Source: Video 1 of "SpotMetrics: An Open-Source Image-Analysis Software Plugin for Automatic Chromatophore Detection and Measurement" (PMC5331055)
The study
The authors present a Fiji plugin that detects, numbers and tracks chromatophores (pigmented skin organs opened by radial muscles under neural control) in video, and measures their area and colour. The animals were squid, observed without invasive methods; the species in this movie is not stated.

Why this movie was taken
It appears to be an overlay video exported by the plugin. The view is from above in a single panel: dark spots on paler grey skin. No fluorescent marker is used. Yellow outlines mark tracked spots; white labels give the track number (T...) followed by the spot's area in square pixels. Not every dark spot is labelled. There are 479 frames; frame rate, real duration, scale and any stimulus are not given, and no clock is printed.

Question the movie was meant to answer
Can individual chromatophores be followed and measured through the video, and how, if at all, do their areas and positions change?

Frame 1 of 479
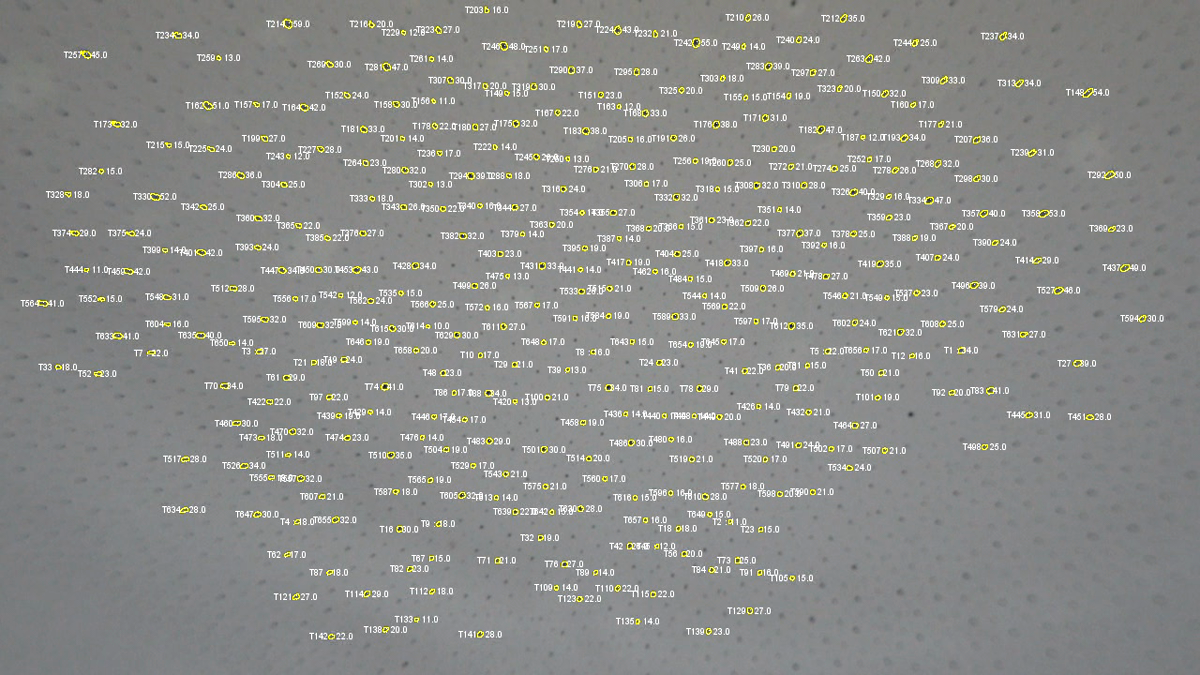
The squid's fin skin is holding most of its chromatophores closed, leaving the animal pale. Each chromatophore is a small organ: an elastic sac of pigment ringed by radial muscle fibres, with associated nerve and glial cells. In squid generally, motor neurons in the brain drive these muscles directly, those of the posterior chromatophore lobes serving the mantle and fin (PMC8250766); contraction stretches the sac into a broad disc within a fraction of a second, and when firing stops the elastic sac recoils to a dot. Area is therefore a readout of muscle activity, and tracking many organs at once can show whether they act singly, in groups or together.

Here the pigment sits in scattered, well-separated dots, with outlined areas of roughly 10 to 60 square pixels and wide pale skin between them. That fits relaxed muscles and little motor drive, though one frame cannot exclude weak tone. Larger, darker organs lie among smaller ones; this could reflect age, since squid insert new chromatophores between older ones as skin grows, or slightly different degrees of opening. Some outlines toward the sides look flattened, probably because the fin curves away. The smallest organs span only a few pixels, so only sizeable or sustained area changes will be convincing. The clip stretches about one second of recording, 60 images roughly 17 ms apart, over 479 frames by blending, so frames between recorded images hold no new measurement.

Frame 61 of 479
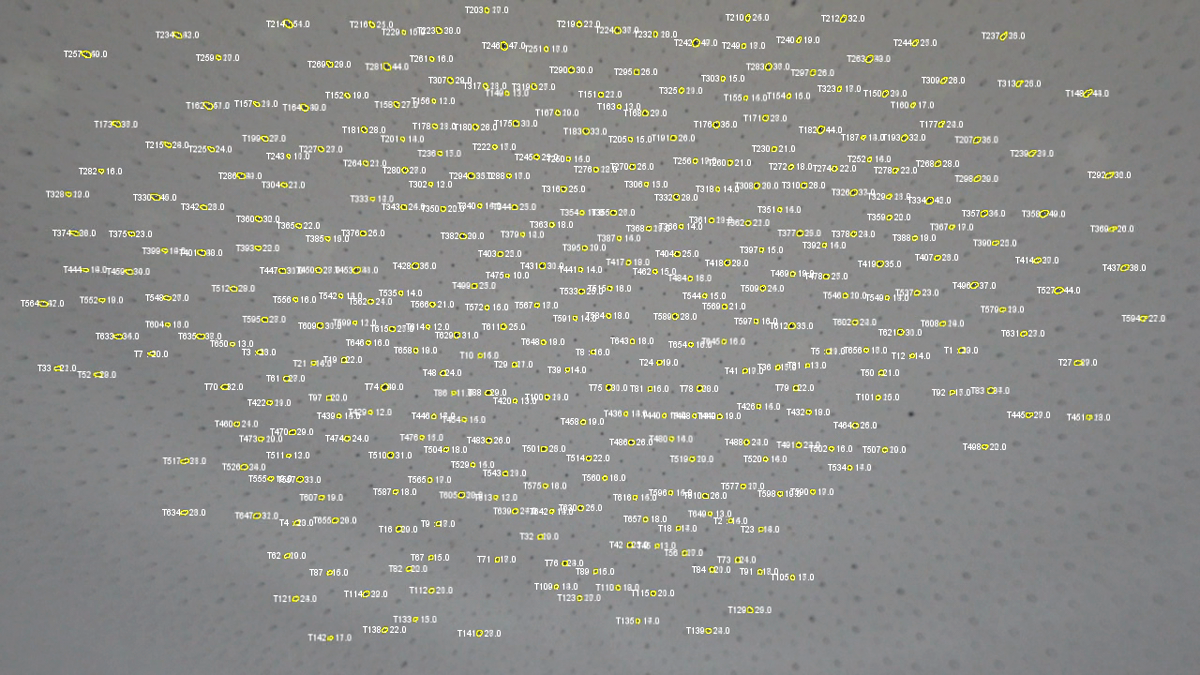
The squid is keeping its chromatophores closed and its skin pale, with no convincing expansion, spreading wave or local darkening over these frames. T74 goes from 41 to about 40 square pixels and T428 from 34 to about 35, after wavering by a few pixels in both directions. T633, toward one side of the patch, drifts from 41 to about 34, but its neighbour T635 changes only from 40 to about 38. For organs this small, a shift in the detected edge could explain such differences, so they are weak evidence of muscle relaxation.

Each organ also keeps its place among its neighbours, so the skin carrying them is neither stretching nor sliding appreciably. Elastic recoil of the sacs, with little or steady motor drive, probably maintains this state. Opening in squid generally enlarges a sac severalfold, which would stand out here, although the stretch covers only about an eighth of a second, too short to say how long the animal stays pale.

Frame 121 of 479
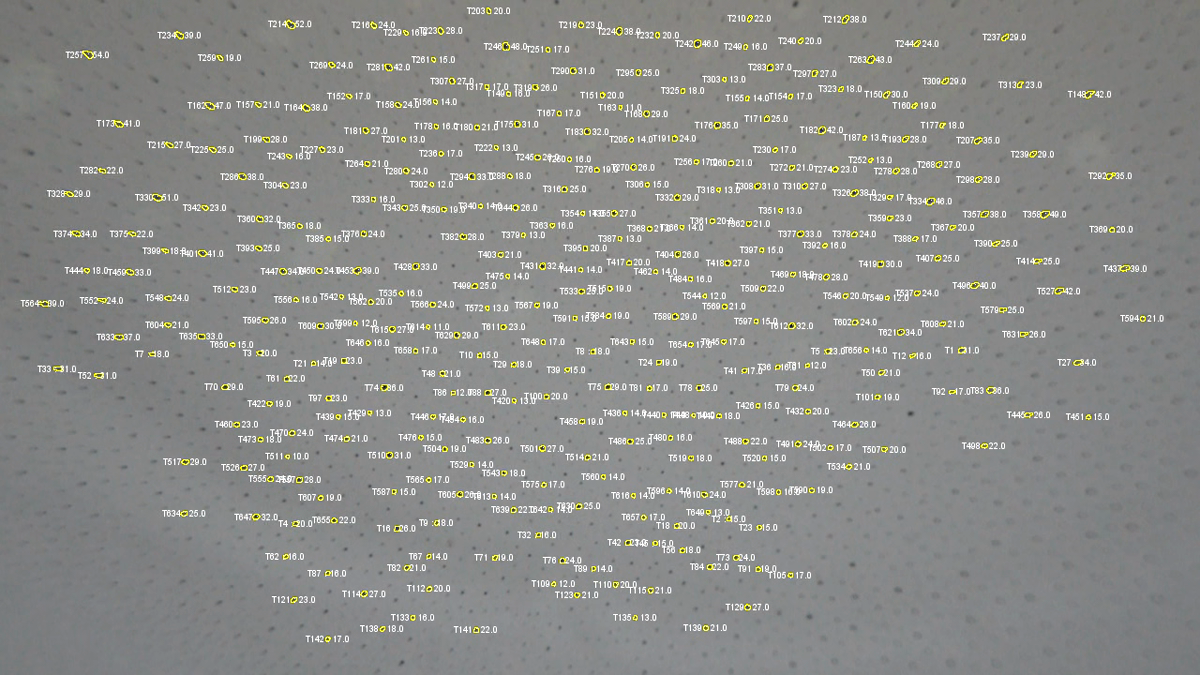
The squid continues to hold its chromatophores nearly closed, and no organ opens convincingly. T633, whose decline I noted earlier, rises from 34 to 43 square pixels, falls to 31 and returns to 37, while its neighbour T635 stays between about 33 and 37. That reversal further weakens relaxation as an explanation for the earlier drop; an unstable detected edge on oblique skin is more likely. Slight muscle flicker is not excluded, since squid chromatophores can show miniature, nerve-driven expansions, though these were measured in expanded organs (PMC3069962). T70 and T74 each end only a few square pixels lower, within the same sort of scatter, so they do not show a coordinated change in motor drive.

The lattice of organs stays intact. At one edge of the tracked patch, many organs shift together by only about two pixels, which fits a slight tilt or bend of the fin rather than individual organs migrating. Pallor therefore persists, probably because little motor drive opposes the sacs' elastic recoil.

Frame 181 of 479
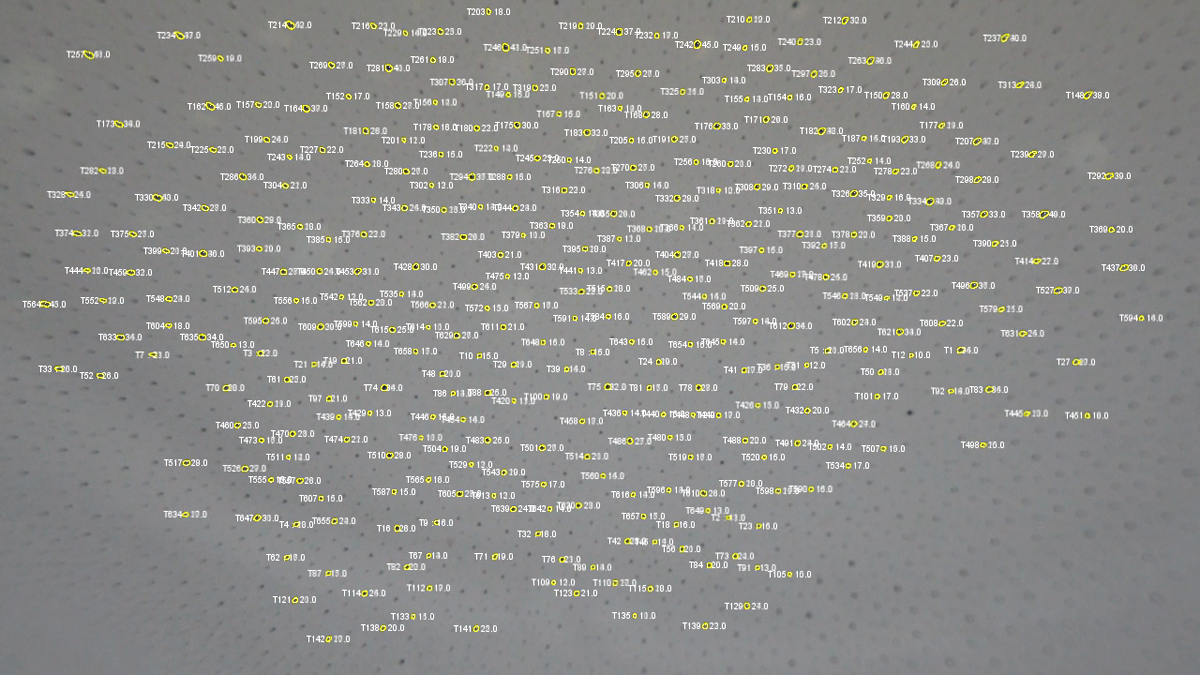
The squid keeps its skin pale, with its chromatophores still nearly closed and no organ opening or wave of darkening crossing the patch. The nearest thing to a trend is among a few larger neighbours toward one side: T453 stays near 38 to 40 square pixels, then ends at about 31, T447 goes unevenly from 34 to about 27, and T428 slips from 33 to about 30. A little residual muscle tone easing off would look like this, but T450, lying between T447 and T453, stays near 24, and other nearby organs, such as T510, rise and fall by several square pixels. A local drop in motor drive is therefore only a guess, and edge-detection scatter explains the changes as well.

The organs also keep their spacing, so the skin is not visibly stretching or contracting. Sustained pallor still fits sacs held small by elastic recoil with little motor drive.

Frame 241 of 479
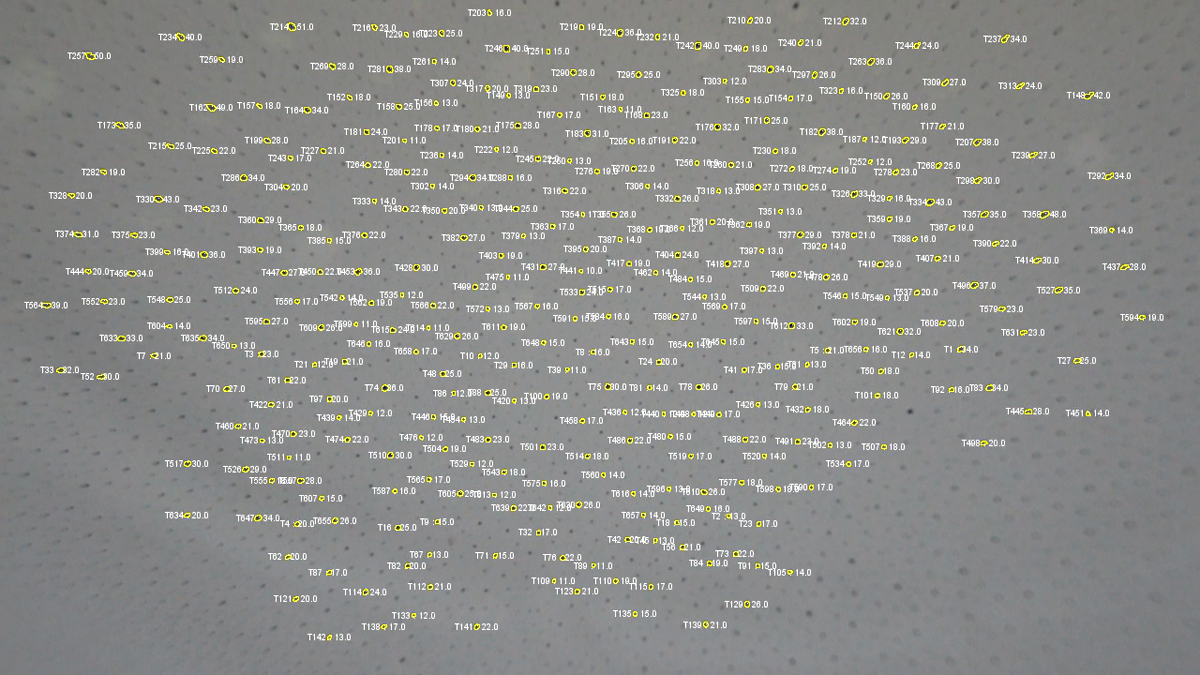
The squid is still holding its chromatophores nearly closed, with no organ opening and no spread of darkening. T453, whose drop I tentatively linked to easing muscle tone, is back at 36 square pixels from 31, while T447 and T428 stay near 27 and 30. That partial reversal weakens the idea of a local fall in motor drive.

Near the middle of the patch, T76 climbs from 21 to about 26, then returns to 21. A weak, brief pull by its radial muscles is possible, but nearby T84 and T73 show no matching rise, and organs this small scatter by several square pixels anyway. Larger organs are steadier in proportion: T75 stays at about 29 to 33, and T612 ends at 33 after briefly reaching 37.

The organs also keep their spacing, so the skin is not measurably stretching. Elastic recoil against little or steady motor drive probably still keeps the animal pale.

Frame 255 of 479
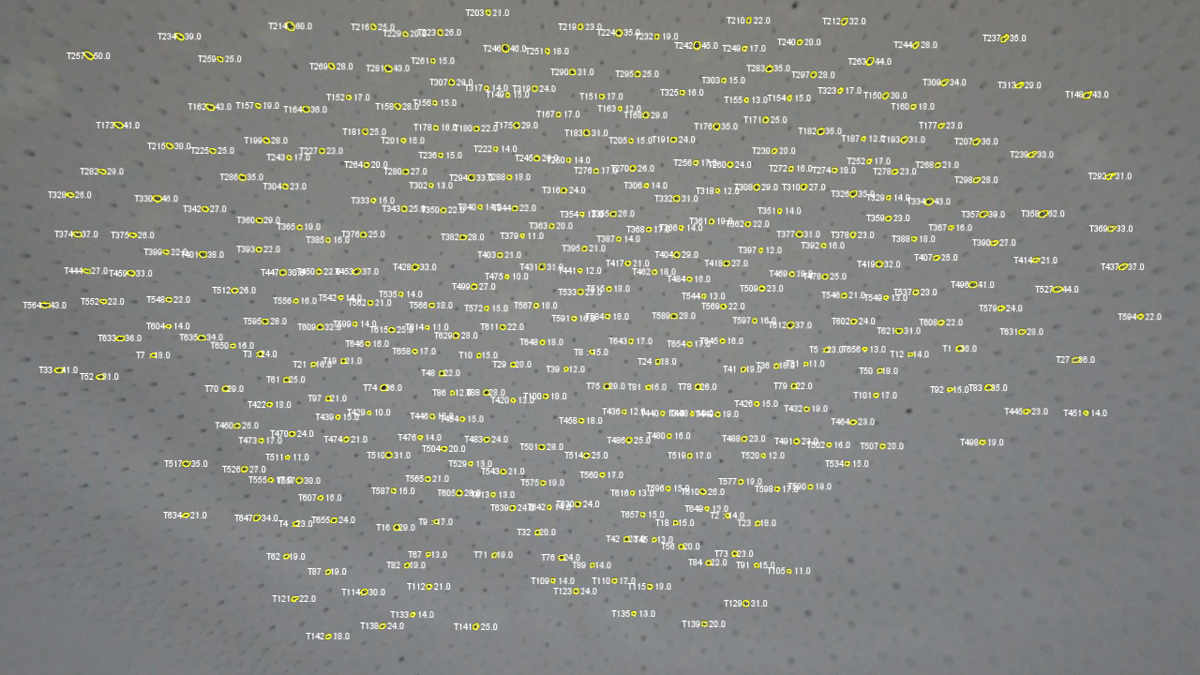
The squid is still holding its chromatophores nearly closed, although many outlines now read larger. T214 goes from 51 to 60 square pixels, T369 from 14 to about 33, T501 from 23 to 28, T514 from 18 to 25 and T612 from 33 to 37, mostly late in the interval. At the same moment the whole field begins to dim evenly, toward a loss of about 5%, pale skin as much as pigment. Spreading pigment would darken the organs against the skin around them, and untracked organs do not become any darker relative to it.

A change in light or camera exposure therefore explains the larger outlines better than motor drive to the radial muscles. The response is also uneven, as T358 only goes from 48 to 52, T74, T75 and T78 barely change, and T162 and T414 shrink. The change in light could accompany a stimulus to the animal, but none is documented and that is a guess. The organs keep their spacing, so the skin is not stretching.

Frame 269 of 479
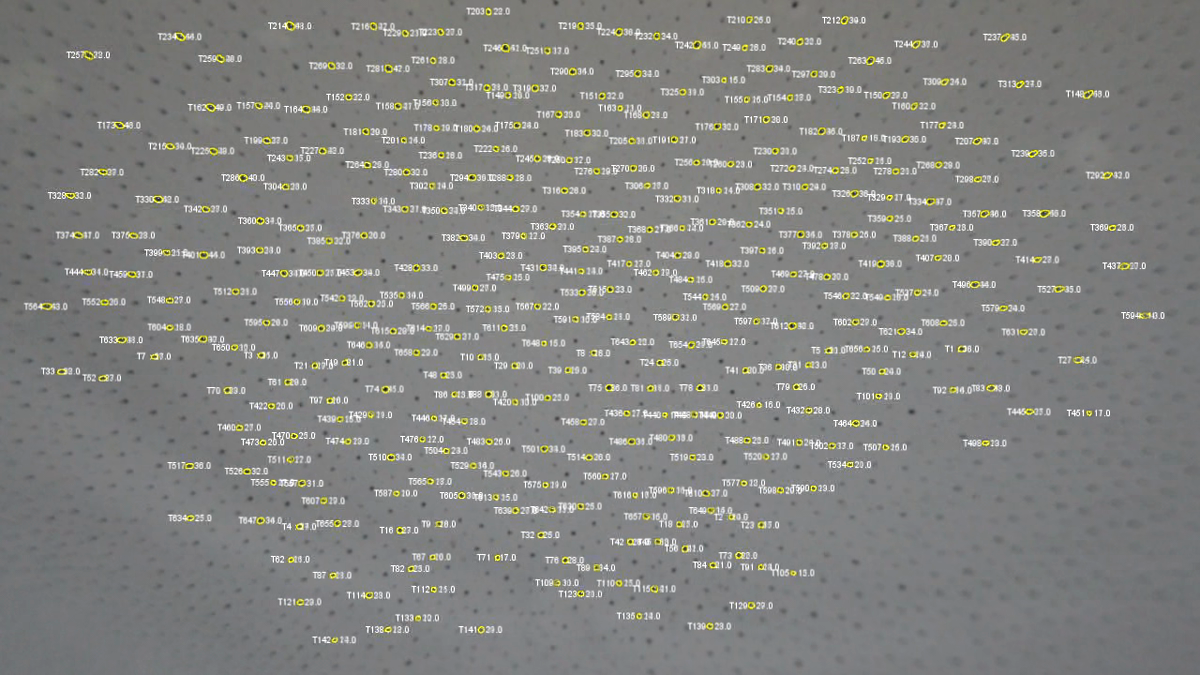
The squid is now beginning to open many of its chromatophores together, the first real sign of a shared motor command. Until about frame 265 pigment does not spread: outlines creep up a little, as with T74 from 36 to 41 square pixels and T75 from 29 to 36, but untracked organs are no darker than at rest. In the last few frames small organs then jump together, with T607 going from 17 to 29 and T86 and T429 roughly doubling from 13 and 11, while untracked organs around them darken too. Near-simultaneous change across the patch fits motor neurons firing together and radial muscles beginning to stretch the sacs.

Larger organs respond less: T428 stays at 33 and T453 slips from about 37 to 34. Small organs may be recruited first, but the same thin rim of added pigment enlarges a small outline proportionally more, so this remains uncertain. T214 falls back from 60 to about 48, so its earlier rise was not part of this response. The organs begin to slide together while keeping their spacing, so the fin moves slightly as a whole and skin stretch cannot explain doubled areas.

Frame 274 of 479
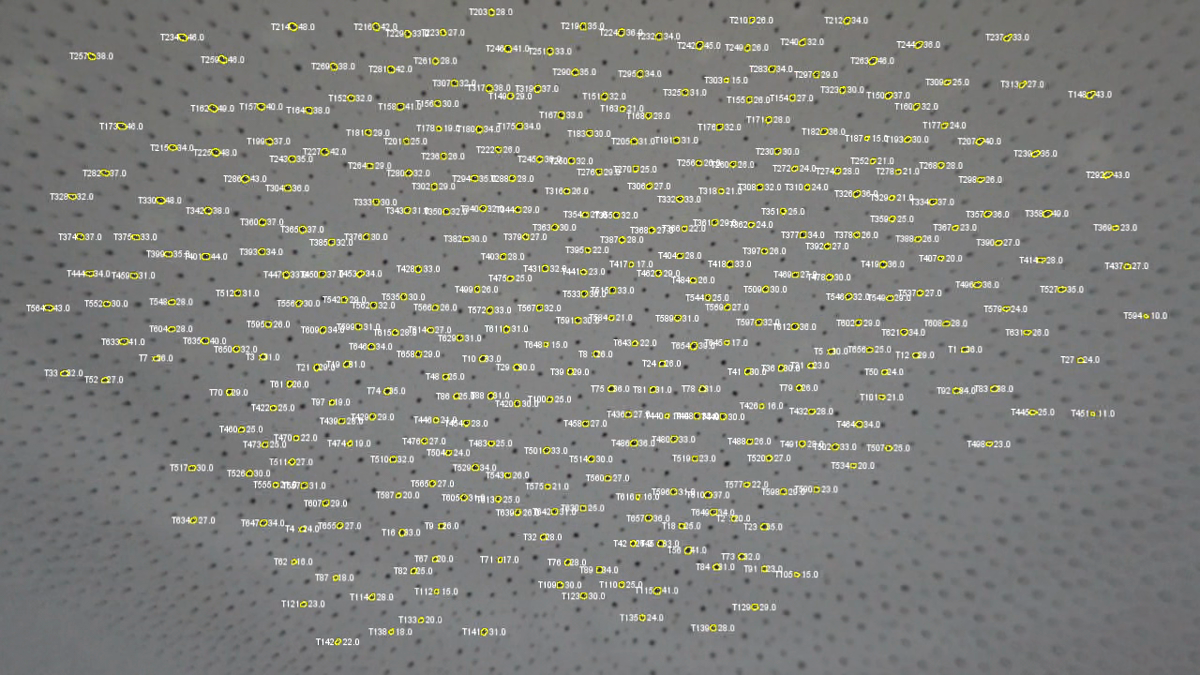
The squid is opening its chromatophores together, though only slightly so far. Dots across the patch, including untracked ones, turn darker and clearer; about seven in ten of the untracked organs I could follow near one edge are by now clearly darker than they ever were at rest. The near-synchrony fits a shared motor command pulling on the sacs through their radial muscles, rather than excitation creeping from organ to organ. The organs remain dots far short of full expansion.

The printed areas agree for many small organs but not all. T556 rises from 19 to 30 square pixels and T16 from 27 to 33, whereas T112 falls from 21 to 15 and T74 returns from 41 to 35, so outlines are a poor guide to such a small response. The numbers hold through most of the interval because they belong to one recorded image, not because they lag behind the pigment. The whole lattice has moved by about the width of a small resting organ with its spacing unchanged, so the fin is moving but not stretching.

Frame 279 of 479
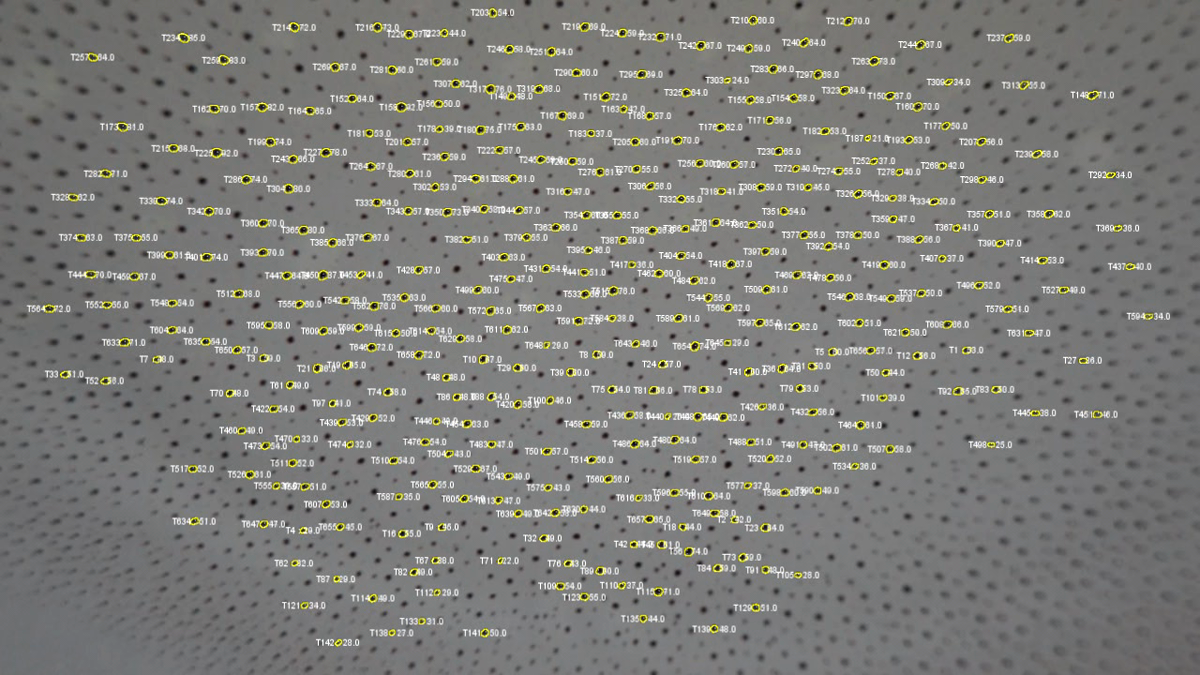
The squid is now clearly opening its chromatophores in concert. Areas roughly double across the patch from one recorded image to the next, about 17 ms: T612 goes from 36 to 62 square pixels, T464 from 34 to 61, T507 from 25 to 58 and T607 from 29 to 53. Untracked organs darken in step, with no visible front crossing the skin, although one side of the patch runs slightly ahead of the other. This fits a burst of motor-neuron firing that makes the radial muscles stretch many sacs at once.

Larger organs such as T428 now enlarge strongly too, which weakens my idea that small ones were preferentially recruited. The response is still uneven, as T498 barely changes (23 to 25) and T142 only goes from 22 to 28. These lie near the patch edge, where oblique skin or poor focus may hide some opening. T453 rises only from 34 to 41 while its neighbour T450 goes from 37 to 87, so some of the inequality lies between adjacent organs.

Spacing is unchanged, ruling out skin stretch. The organs remain separate dots, so expansion is probably only partial.

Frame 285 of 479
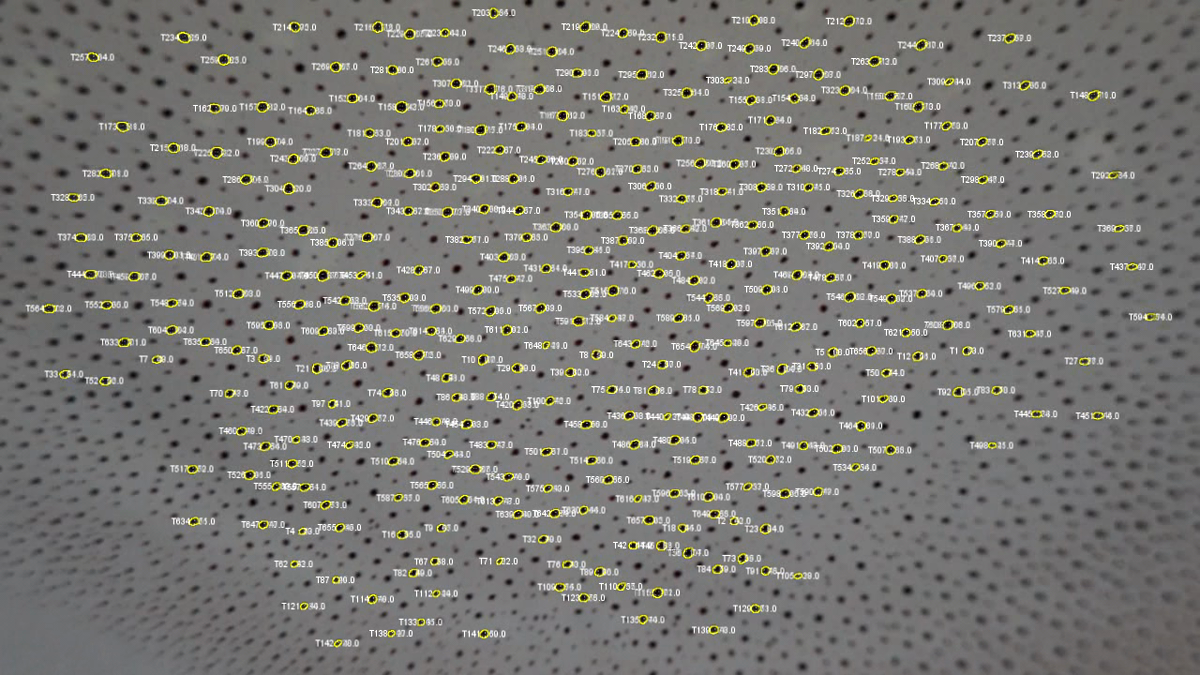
The squid keeps its chromatophore command switched on, and the sacs go on opening with no sign of tapering. Untracked organs grow darker and broader steadily, and small dots between larger ones become easier to see, probably lesser organs stretching enough to show. No organ recoils, which fits continued motor-neuron firing holding the radial muscles in contraction rather than a single brief twitch.

Interior and edge organs gain together: T464 is passing from 61 toward 89 square pixels and T507 from 58 toward 85, while T133 goes from 31 to about 45 and T138 from 27 to about 37. T142, which I noted as a weak responder, also enlarges, so the edge organs are taking part, with smaller gains. The organs keep their spacing and remain separate, with pale skin between them, so expansion is still partial.

